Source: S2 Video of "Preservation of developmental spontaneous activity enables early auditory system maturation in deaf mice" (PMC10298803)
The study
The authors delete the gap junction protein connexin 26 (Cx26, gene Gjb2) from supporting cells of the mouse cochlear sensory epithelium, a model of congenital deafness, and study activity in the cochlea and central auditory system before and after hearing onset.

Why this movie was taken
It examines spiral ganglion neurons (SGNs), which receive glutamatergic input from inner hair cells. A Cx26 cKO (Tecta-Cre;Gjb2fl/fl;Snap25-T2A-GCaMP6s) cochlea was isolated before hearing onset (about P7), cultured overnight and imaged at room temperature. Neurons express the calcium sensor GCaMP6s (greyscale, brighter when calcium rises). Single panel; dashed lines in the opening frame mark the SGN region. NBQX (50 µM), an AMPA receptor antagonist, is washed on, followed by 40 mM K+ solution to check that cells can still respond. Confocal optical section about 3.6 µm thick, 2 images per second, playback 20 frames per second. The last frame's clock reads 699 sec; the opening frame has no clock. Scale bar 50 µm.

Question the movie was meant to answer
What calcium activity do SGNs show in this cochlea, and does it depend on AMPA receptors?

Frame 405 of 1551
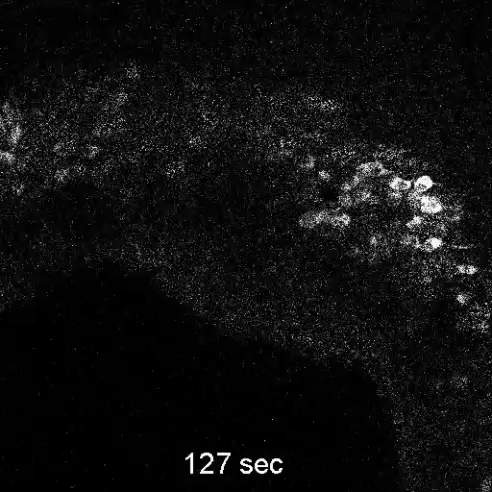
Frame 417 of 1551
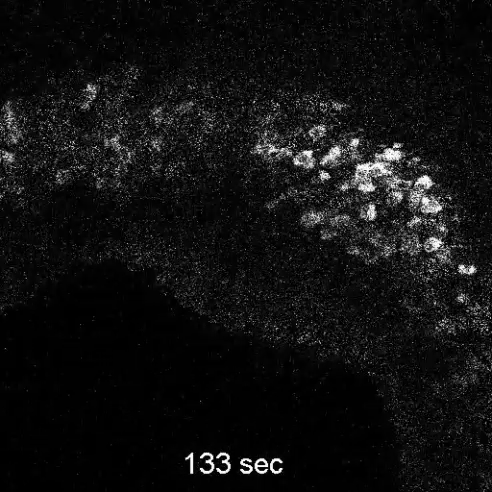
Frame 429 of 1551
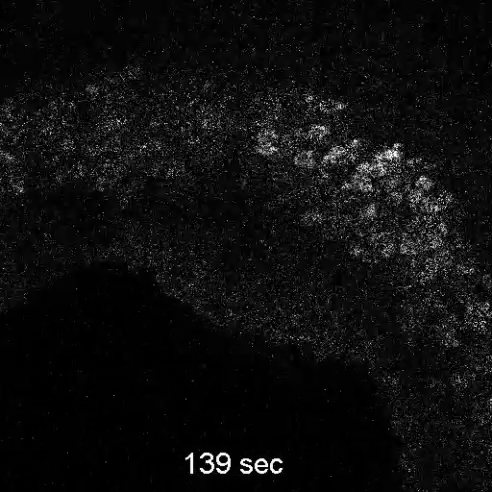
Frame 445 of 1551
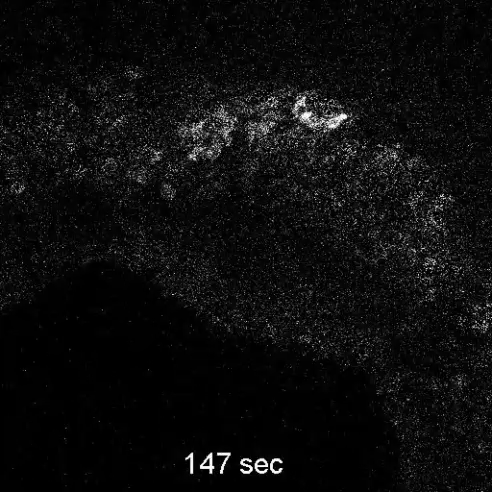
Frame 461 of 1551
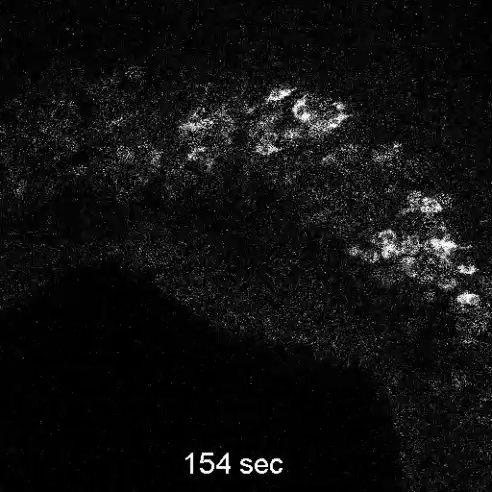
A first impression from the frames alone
A core set of curve SGNs joins several bursts with changing partners, including a separate inner-edge cluster. Seen: a few somata near the outer edge are lit at 127, 154, 189, 252 and 295 s. At 127, 189 and 295 s a small inner-edge cluster also lights, with weaker neurons between. At 154 and 252 s that cluster is faint and the row of somata lower in the curve is strong instead. Inference: the core may receive input common to two overlapping ensembles, for example through immature branched fibres reaching more than one hair cell, or two source regions may excite overlapping runs of hair cells. A single source of variable size would give nested sets; alternating partners fit that less well.

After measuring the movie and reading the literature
Overlapping groups of ear neurons fire in turns
In one developing mouse cochlea lacking connexin 26, 11 of 60 measured auditory neurons fired in the same four bursts while their partners changed, most simply (but not proven) because successive bursts start at shifted places along the hearing organ and overlap.

Before hearing begins, supporting cells of the cochlea excite small runs of inner hair cells, and these drive groups of spiral ganglion neurons. The first reader noticed a few neurons that joined five bursts, sometimes with an inner-edge cluster and sometimes with a row lower down.

The observation holds. Of 60 somata, 11 joined all four bursts at 155, 191, 252 and 292 s; 7 joined only 155 and 252 s, and 2 only 191 and 292 s. The inner-only set is thus very small, and one inner cell is barely selective. The sets are not nested: the largest burst recruits 1 of the 7 lower-only somata. Drift is too small to produce this. One bright 'core' spot is two touching somata with different schedules.

The reader offered two causes: branched fibres reaching several hair cells, or two source regions exciting overlapping runs of hair cells. I favour the second, with less confidence than at first. The test that came out against it: over all 14 bursts, 47 of 60 somata skip at least one intermediate burst, close to chance (53.7, p=0.025), so one ordered chain does not describe the record. My gap-free four-burst chain was selected, and 226 of 1001 such sets are equally free of gaps. Two-place bursts may explain part of this, but I did not separate them.

What remains in favour: the three sets lie in order along the ganglion; shorter chains beat a null that keeps footprint shape; and all 7 lower-only somata also fire with the next set at 71 and 237 s. Synchrony at matched distance is 0.58 across the ganglion and 0.18 along it, so an inner partner 70-100 µm away is expected. Core neurons show little sign of special wiring: outside the four defining bursts they join 2, others 3, although the bursts they join span slightly more of the axis (48 against 40 µm).

Firing patterns are seen; cause is not. No fibres or hair cells are in view. In S1, 13 of 30 overlapping event pairs in control and 12 of 32 in cKO are not nested, but places with two or more events to each side are rare (4 and 6 of 82). Nothing here points to loss of connexin 26, and no control SGN movie exists.

The paper reports spatially restricted groups and draws overlapping ones (Fig 4c), with a banded hair-cell correlation matrix (Fig 3j). Hair-cell synchrony falling with distance is known (PMC6262317). What is left is a membership analysis in the ganglion of one cochlea: an ordinary consequence of known patterns. Branch convergence stays possible but unneeded.

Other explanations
1. Core neurons take input from several hair cells through immature branches (about 15% as main cause). For: core somata join 6 events against 5, over a slightly wider axis span (48 against 40 µm), and P8 terminals still carry about 3.6 branches (PMC7418533). Against: core cells were selected for joining four events; outside those four they join 2, others 3. The needed test, tracing fibres of core cells, cannot be run here.
2. One source of varying strength (nested): under 3%. Partner swap; 1 of 7 lower-only somata in the largest burst; held-out AUC 0.64. The 0.38 from leave-one-event-out participation is biased downward and is not relied on. Against my rejection: the Rasch model had the better held-out log-likelihood (-0.66 against -0.75).
3. Inner cluster and core driven by independent sources that coincide: about 5%. Onsets agree within about 1 s in 3 of 3 events (125.6/126.4, 188.4/188.6, 291.0/290.3; sampling 1.5 s), though 3 events is few. Coincidence is likely for the lower lobes at 174 and 292 s.
4. Drift, focus or bleed-through: under 2%.

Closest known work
Nearest: PMC6262317 (opened by passages). Same: at P6-P7 hair-cell synchrony falls from about 0.6 at 10 µm to 0.1-0.2 at 60 µm, the condition for overlapping groups. Differs: hair cells, wild type, no ganglion.
PMC7015667 (opened by passages): Ca2+ rises together in groups of supporting cells, hair cells and SGNs, requiring P2RY1. Differs: passages read do not give SGN membership across events.
PMC7418533 (opened by passages): SGN terminal branches 9.8 (P4), 3.6 (P8), 1.3 (P21). Anatomy only.
PMC10298803, the source.
Left as new: membership of single SGN somata across bursts, and synchrony higher across than along the ganglion, in one cochlea.
Abstract openings only: PMC13237392, PMC12356050, PMC4256264.

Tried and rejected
Single chain over all 14 events: fails (47 of 60 somata with gaps). Zero-gap 4-event chain as decisive evidence: withdrawn, since 226 of 1001 subsets do the same. Simple column shuffle ignored spatial autocorrelation and was replaced by shifted or reflected footprints. Latent-axis models have better held-out AUC but worse log-likelihood than Rasch, so they are overfitted. The 0.38 'nested' score is biased and dropped. First ROI pass included noise (304 peaks); the 77-ROI set split some somata and was merged to 60. My first S1 count, 33 overlapping pairs per genotype, included events cut by the field edge and was replaced. Alternation of partners (three inner bursts, two lower) is too few to test.

